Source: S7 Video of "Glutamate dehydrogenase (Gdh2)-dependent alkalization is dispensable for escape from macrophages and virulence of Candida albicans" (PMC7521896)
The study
The authors examine Gdh2, the mitochondrial glutamate dehydrogenase that deaminates glutamate and releases ammonia. They compare wildtype C. albicans with gdh2-/- mutants in culture, with mouse macrophages and in animal hosts, and ask what role ammonia-driven pH change plays in the interaction.

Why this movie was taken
It is part of the phagosomal pH measurements. Live gdh2-/- cells (strain CFG279), labelled on their surface with pHrodo Red and opsonized with anti-Candida antibody, were added to RAW264.7 mouse macrophages at 3 fungal cells per macrophage, in HBSS (pH 7.4) at 37°C and 5% CO2. S6 Vid is the wildtype counterpart. Single panel: DIC in grey with pHrodo overlaid in a rainbow intensity scale (apparently blue low, through green and yellow, to red high). pHrodo is brighter at lower pH. The macrophages carry no dye. 20X objective; one image about every 2 min; printed clock 0 to 218 min. Scale bar 50 µm.

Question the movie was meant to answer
How does the pHrodo signal of the gdh2-/- cells behave over time in the presence of macrophages, and what do the fungal cells and macrophages do meanwhile?

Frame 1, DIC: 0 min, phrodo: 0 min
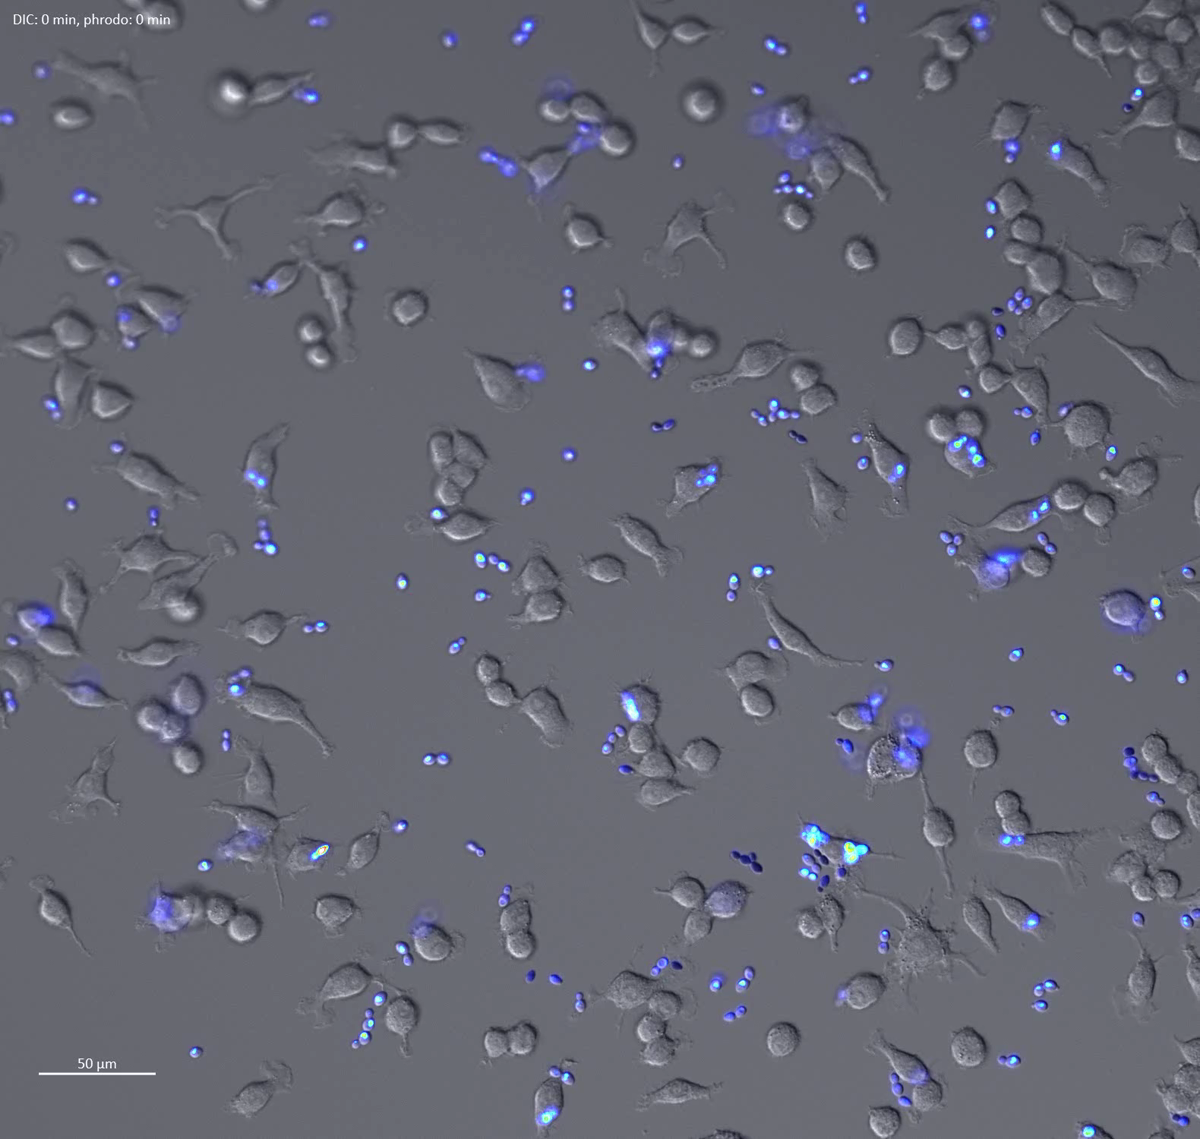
The two players here are RAW264.7 macrophages, spread or rounded on the substrate, and much smaller *C. albicans* cells lacking Gdh2. The antibody coat on the fungus should engage macrophage Fc receptors and drive actin-based engulfment. In macrophages generally, the new phagosome then fuses with endosomes and lysosomes while V-ATPase pumps protons in, so surface-bound pHrodo should brighten on swallowed fungi. Wildtype *Candida* could counter this by deaminating glutamate in its mitochondria and releasing ammonia, which binds protons. Removing Gdh2 tests whether that ammonia matters for phagosomal pH, and perhaps for the switch from yeast to hyphae.

The encounter has already begun. The fungi are all yeasts, single, budding or in small clumps, with no hyphae visible. Many still lie free and carry weak pHrodo signal, as expected in pH 7.4 buffer. Others touch macrophages or appear to lie within their outlines, and several of these are brighter, so some uptake and early acidification has probably occurred before the clock starts. Brightness alone does not prove uptake, because some apparently free yeasts also have bright spots, likely from uneven labelling. The diffuse glow over some undyed macrophages is probably from out-of-focus yeasts. Most macrophages appear intact.

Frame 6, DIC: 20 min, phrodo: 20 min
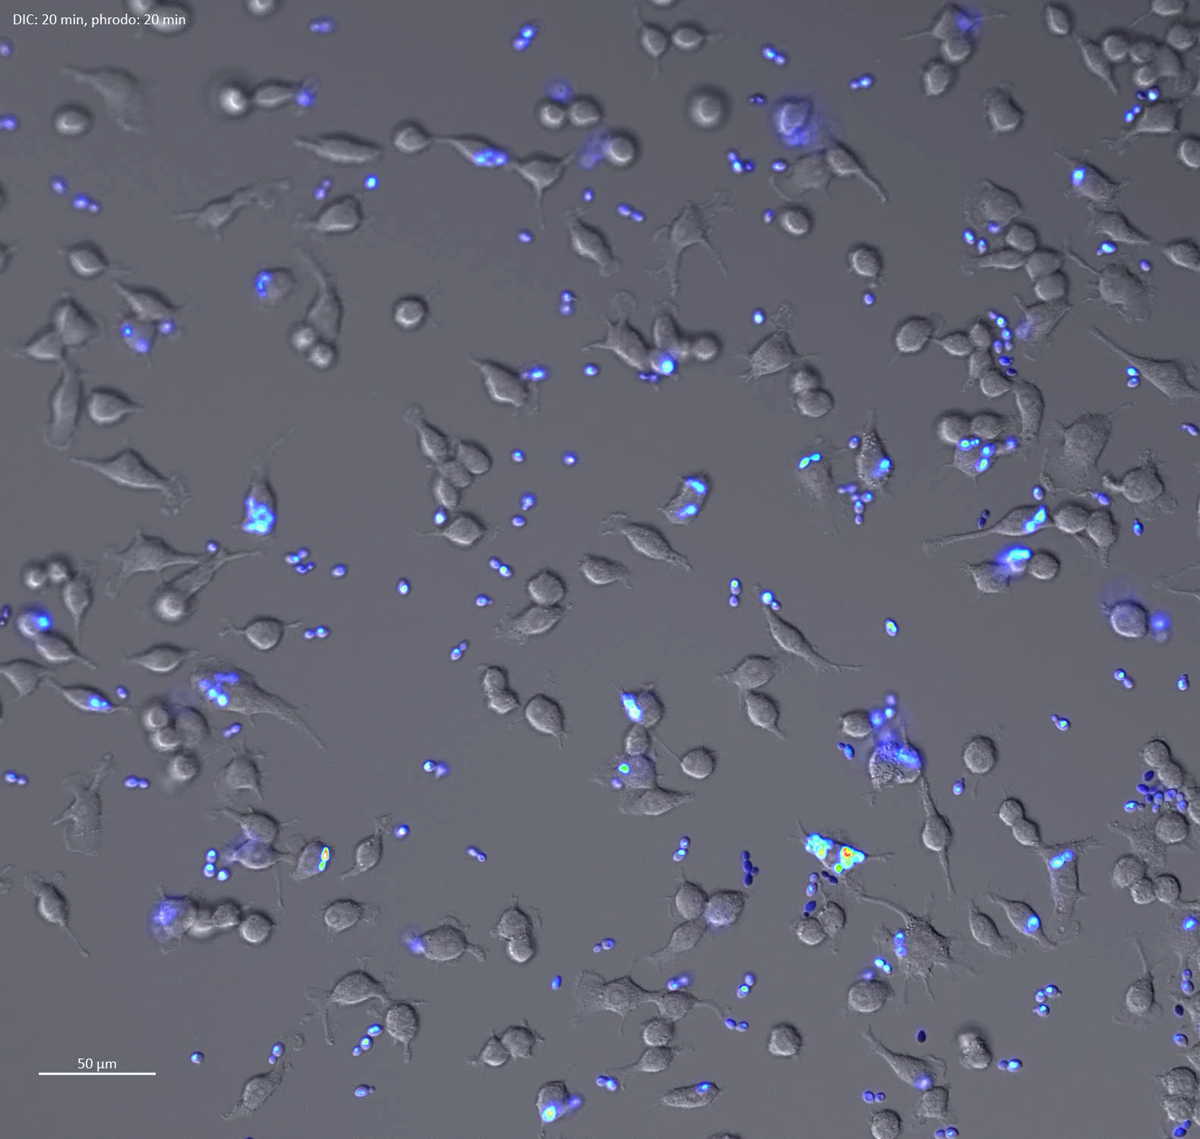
The macrophages are gathering more *gdh2-/-* yeasts, and the pHrodo on several of these indicates that their phagosomes are acidifying. One elongated macrophage, which began with a few yeasts in and just below it, now holds a brighter cluster. Another has yeasts well inside its outline that earlier sat at its edge, and the most heavily loaded macrophage contains the strongest signal in the field. Dim yeasts just outside that cell share its buffer, so its brightness points to a local low pH, although clustering also adds signal. Phagosome fusion with lysosomes and V-ATPase proton pumping probably drive this within minutes.

The response is uneven. Many yeasts remain free and mostly weak, perhaps because uptake depends on chance contact as macrophages crawl and loose yeasts drift. Brightness changes over some rounded cells come and go with focus, so they are not pH readings. All visible fungi are still yeasts. Early acidification fits the absence of Gdh2-derived ammonia, but only the wildtype comparison can show whether that loss matters.

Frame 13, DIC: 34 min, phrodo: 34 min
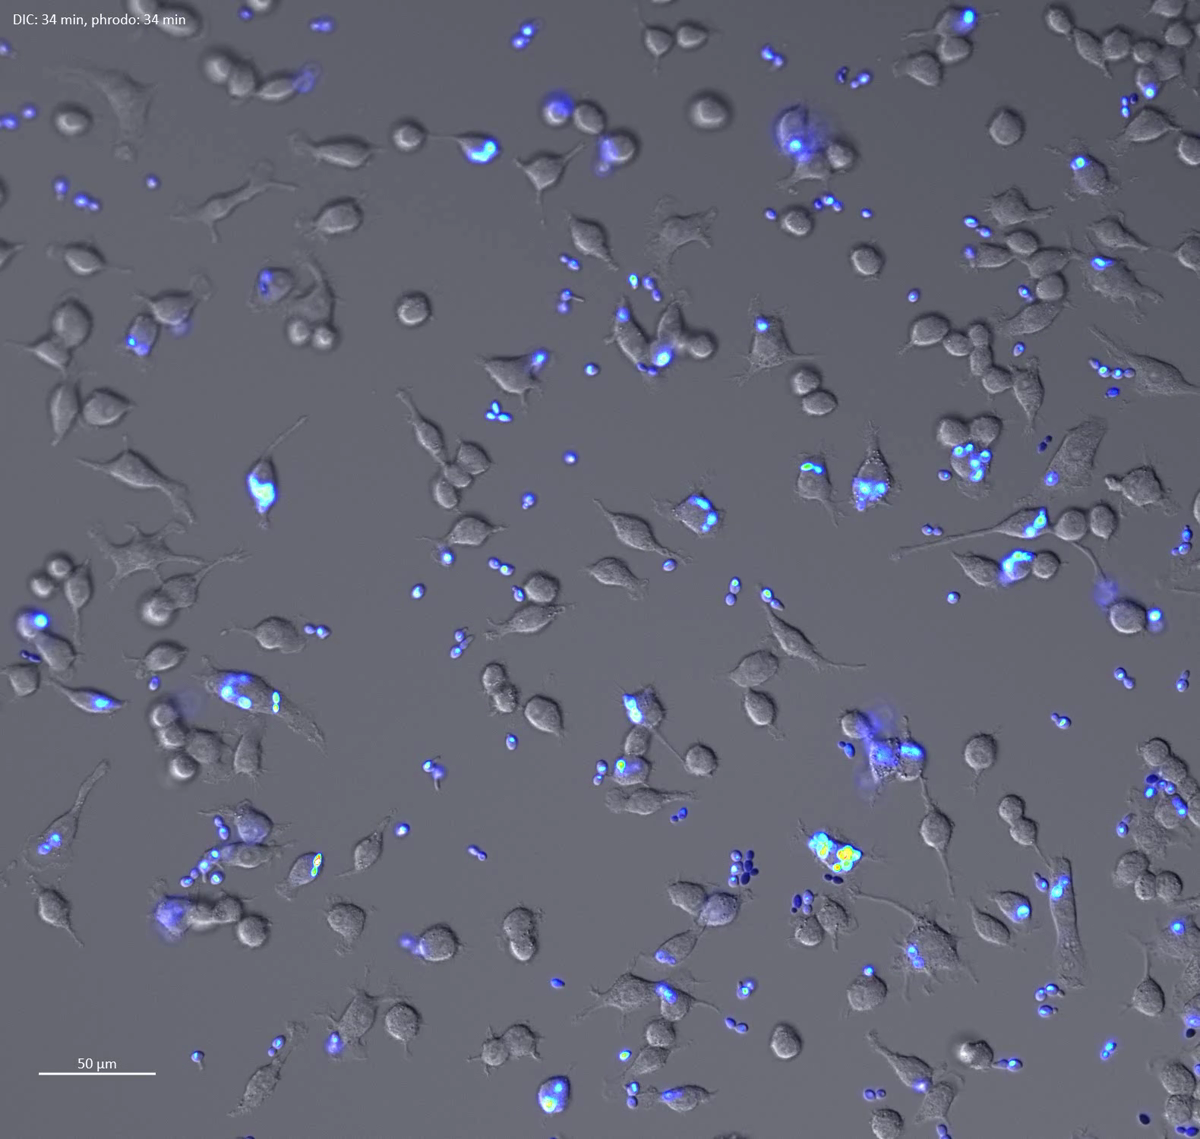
The macrophages are completing captures, and newly swallowed *gdh2-/-* yeasts move into acidifying phagosomes within minutes. One spindle-shaped macrophage right of centre had a loose, dim clump just beyond its lower end. It draws most of the clump against and into its body by about 26 min, and those yeasts then form a brighter group inside it. Actin-driven engulfment followed by lysosome fusion and proton pumping would explain this order, though crowding adds some signal. Phagosomes loaded earlier hold or gain signal: the heavily laden macrophage has retracted its extensions around a brighter mass, while the yeasts just outside remain dim.

Contact does not guarantee capture. A yeast clump beside the chain of macrophages disperses, and several yeasts end up as a free row nearby, so Fc receptor binding was probably too weak or brief to hold them.

A few free fungi are starting to germinate. The isolated pair left of centre buds out a stub at about 24 min, and by 34 min it has a germ tube of about 4 µm and a thinner one opposite, so the switch needs neither a macrophage nor Gdh2. Most loaded macrophages look intact, and nothing yet suggests that swallowed mutants are neutralizing their phagosomes.

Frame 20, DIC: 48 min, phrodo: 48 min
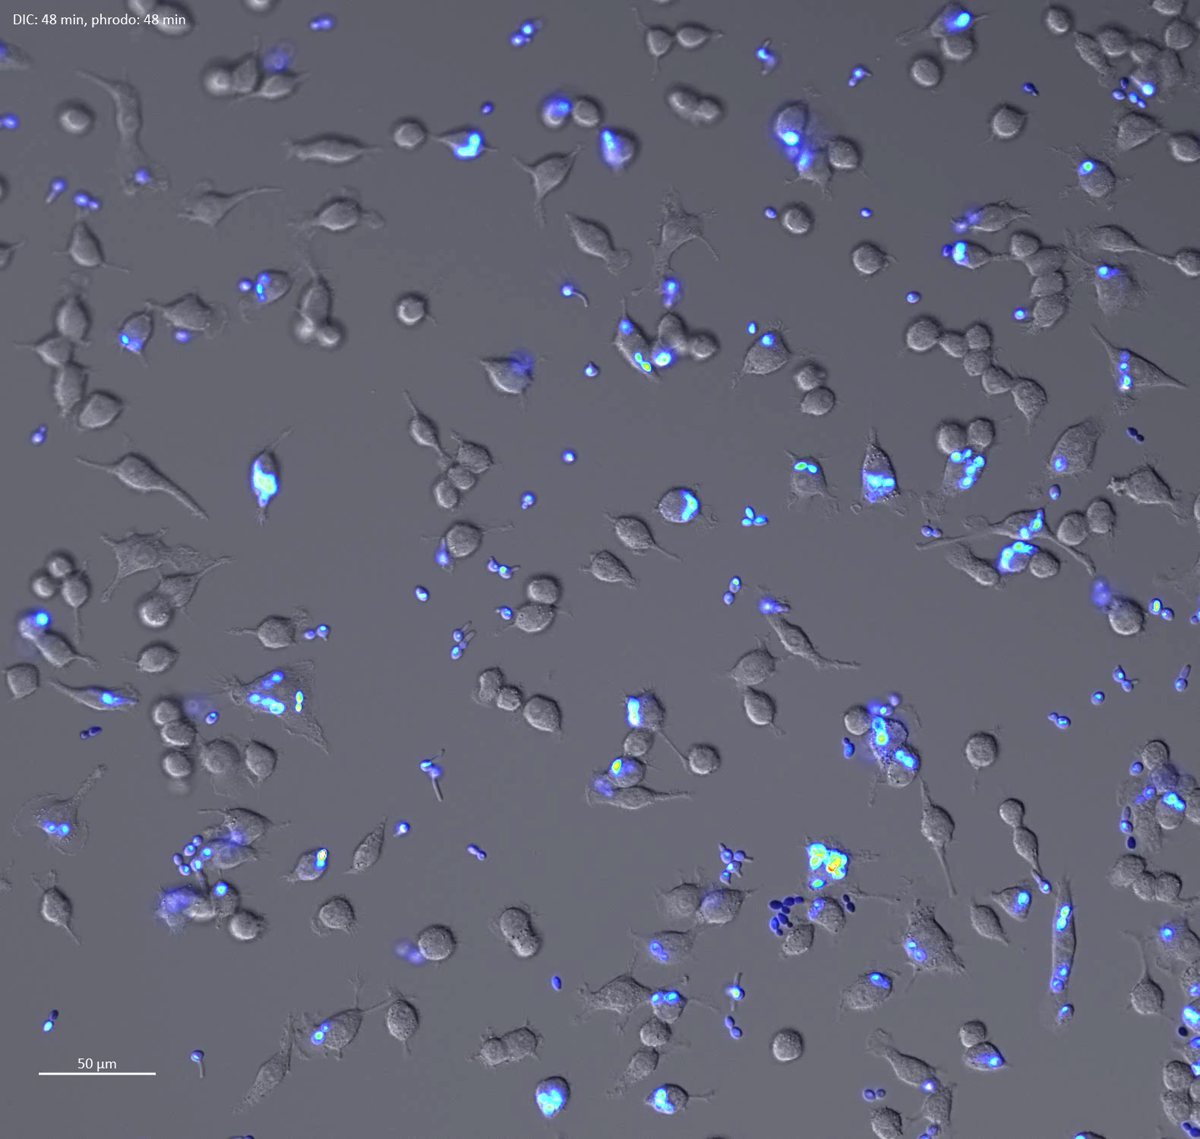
Free *gdh2-/-* yeasts are extending filaments, which confirms that germination in this medium does not require Gdh2. In the isolated pair left of centre, far from any macrophage, the longer germ tube reaches roughly 10 µm and the partner's thinner tube lengthens the opposite way; several other free cells now have shorter ones. The tubes are nearly pHrodo-free, probably because new wall made after labelling lacks dye. Warmth, CO₂ and near-neutral pH probably drive the switch, as known for *Candida*.

Macrophages keep engulfing yeasts. One takes in a neighbouring row of free yeasts, which brightens inside it, and the long, narrow macrophage gains yeasts at its lower end. The heavily loaded cell stays bright while the dark yeasts beside it collect against other macrophages without brightening, so contact alone does not expose the dye to acid. Signal in loaded cells mostly holds or rises, with no clear intracellular filaments or sign of phagosome neutralization.

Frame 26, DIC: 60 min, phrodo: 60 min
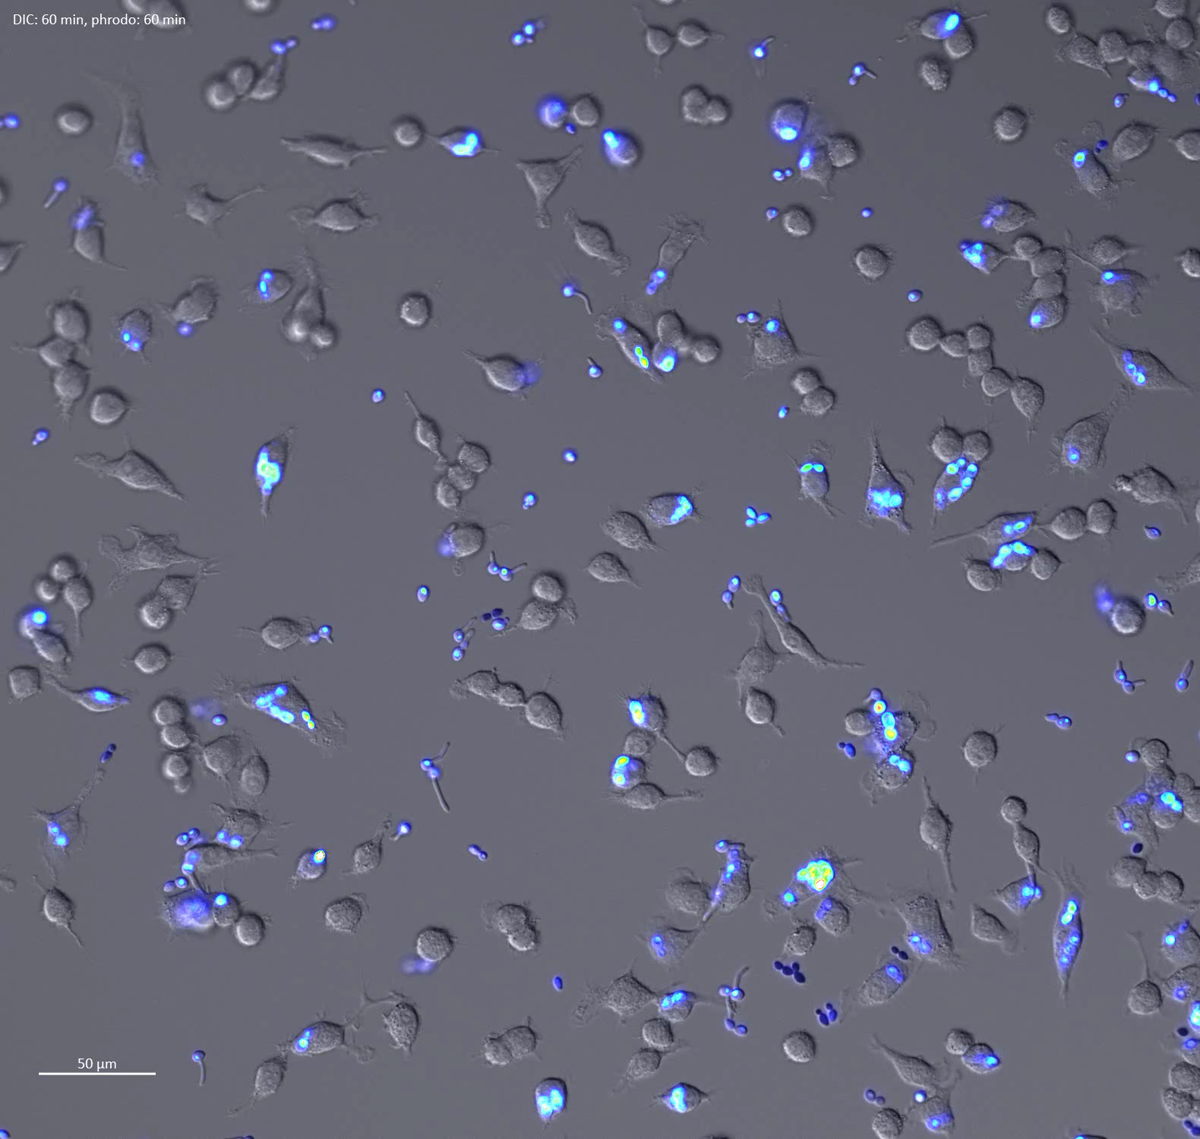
Free *gdh2-/-* cells are lengthening their filaments by polarized tip growth. In the isolated pair left of centre, the longer tube has grown from about 10 to about 16 µm in 12 min, close to 0.5 µm/min, and the partner's opposite tube is now about 10 µm long. More free cells bear clear tubes, so Gdh2 is dispensable for filamentation outside macrophages.

Engulfment continues. A macrophage beside the heavily loaded cell stretches over a loose, partly germinated clump and takes in much of it by 56-60 min, and yeasts in it begin to brighten, fitting newly acidifying phagosomes. Yeasts at the edge of a nearby macrophage group also brighten, while earlier loads stay bright, with no sign of neutralization or clear intracellular hyphae.

The darkest yeasts behave differently: they drift, and those that had collected against macrophages have separated into small groups, still dim. They are probably poorly opsonized. Whether they also carry little dye cannot be told while they stay in neutral buffer.

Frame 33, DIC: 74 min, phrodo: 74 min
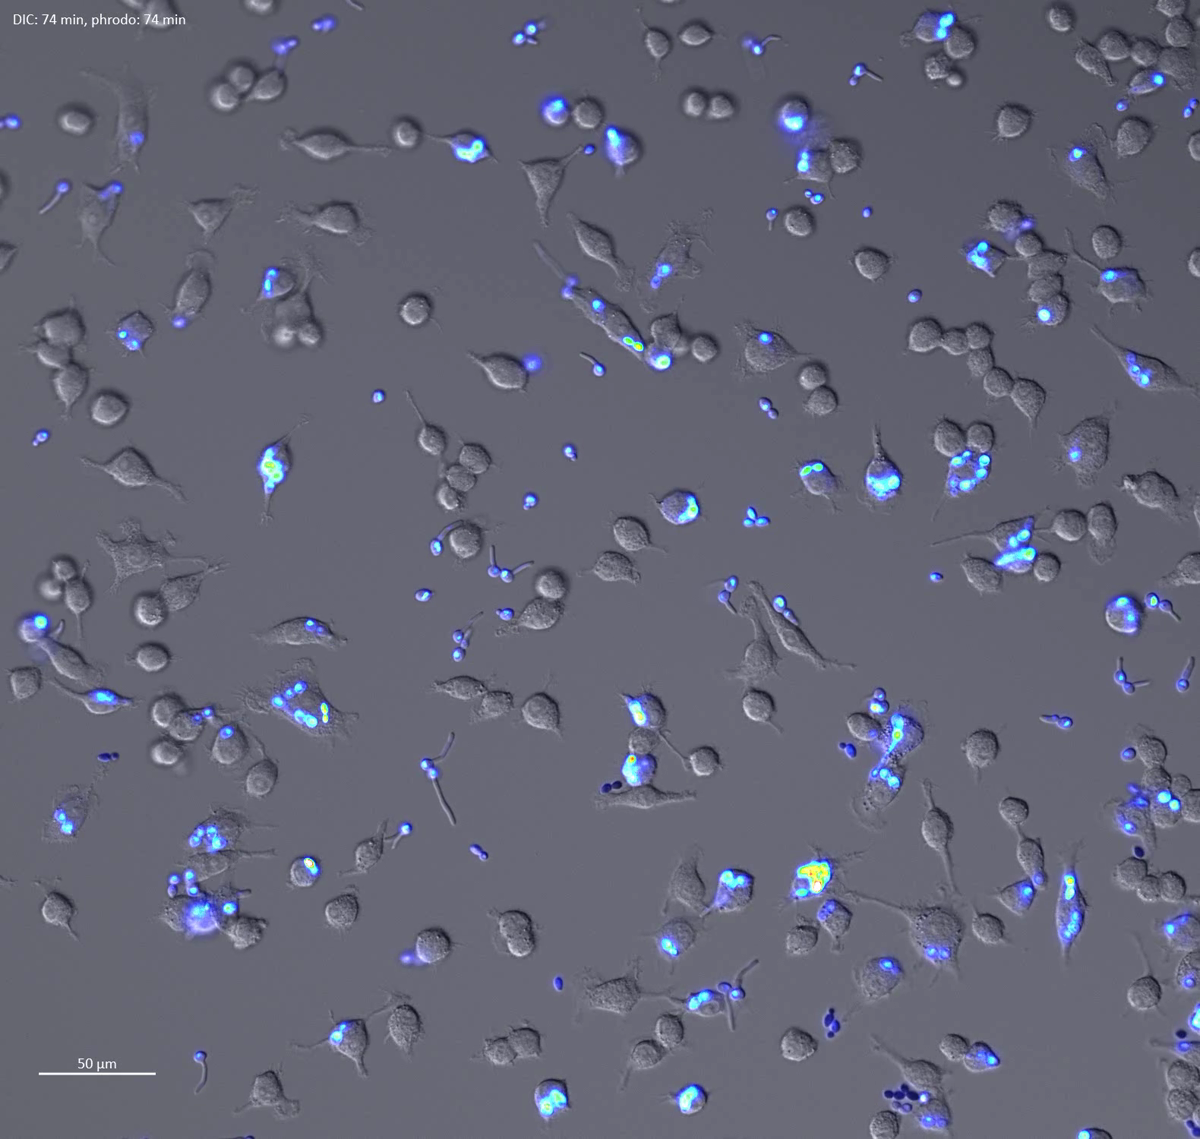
The macrophages are now capturing germinated *gdh2-/-* cells as well as yeasts. The one beside the heavily loaded cell has pulled in its extensions and compacted around its partly germinated catch, which brightens as expected of a maturing, acidifying phagosome. An elongated macrophage above the centre meets the tip of a nearby germ tube at about 64 min and by 74 min has slid along it up to the mother cells, whose second filament points away from it. A spindle-shaped macrophage at left draws in yeasts that sat at its tip.

Dim yeasts still escape: one macrophage that had reached toward a dim pair withdraws and leaves it behind. Others drift onto new macrophages without brightening, consistent with poor opsonization.

The isolated free filament keeps growing at both ends, its longer arm now roughly 22 µm.

The heavily loaded cell and several other macrophages hold or gain pHrodo signal. In the cluster right of centre, however, a few yeasts dim as their macrophages rearrange. Focus or movement could explain this, so it is not evidence of neutralization. Filament growth inside macrophages remains unclear.

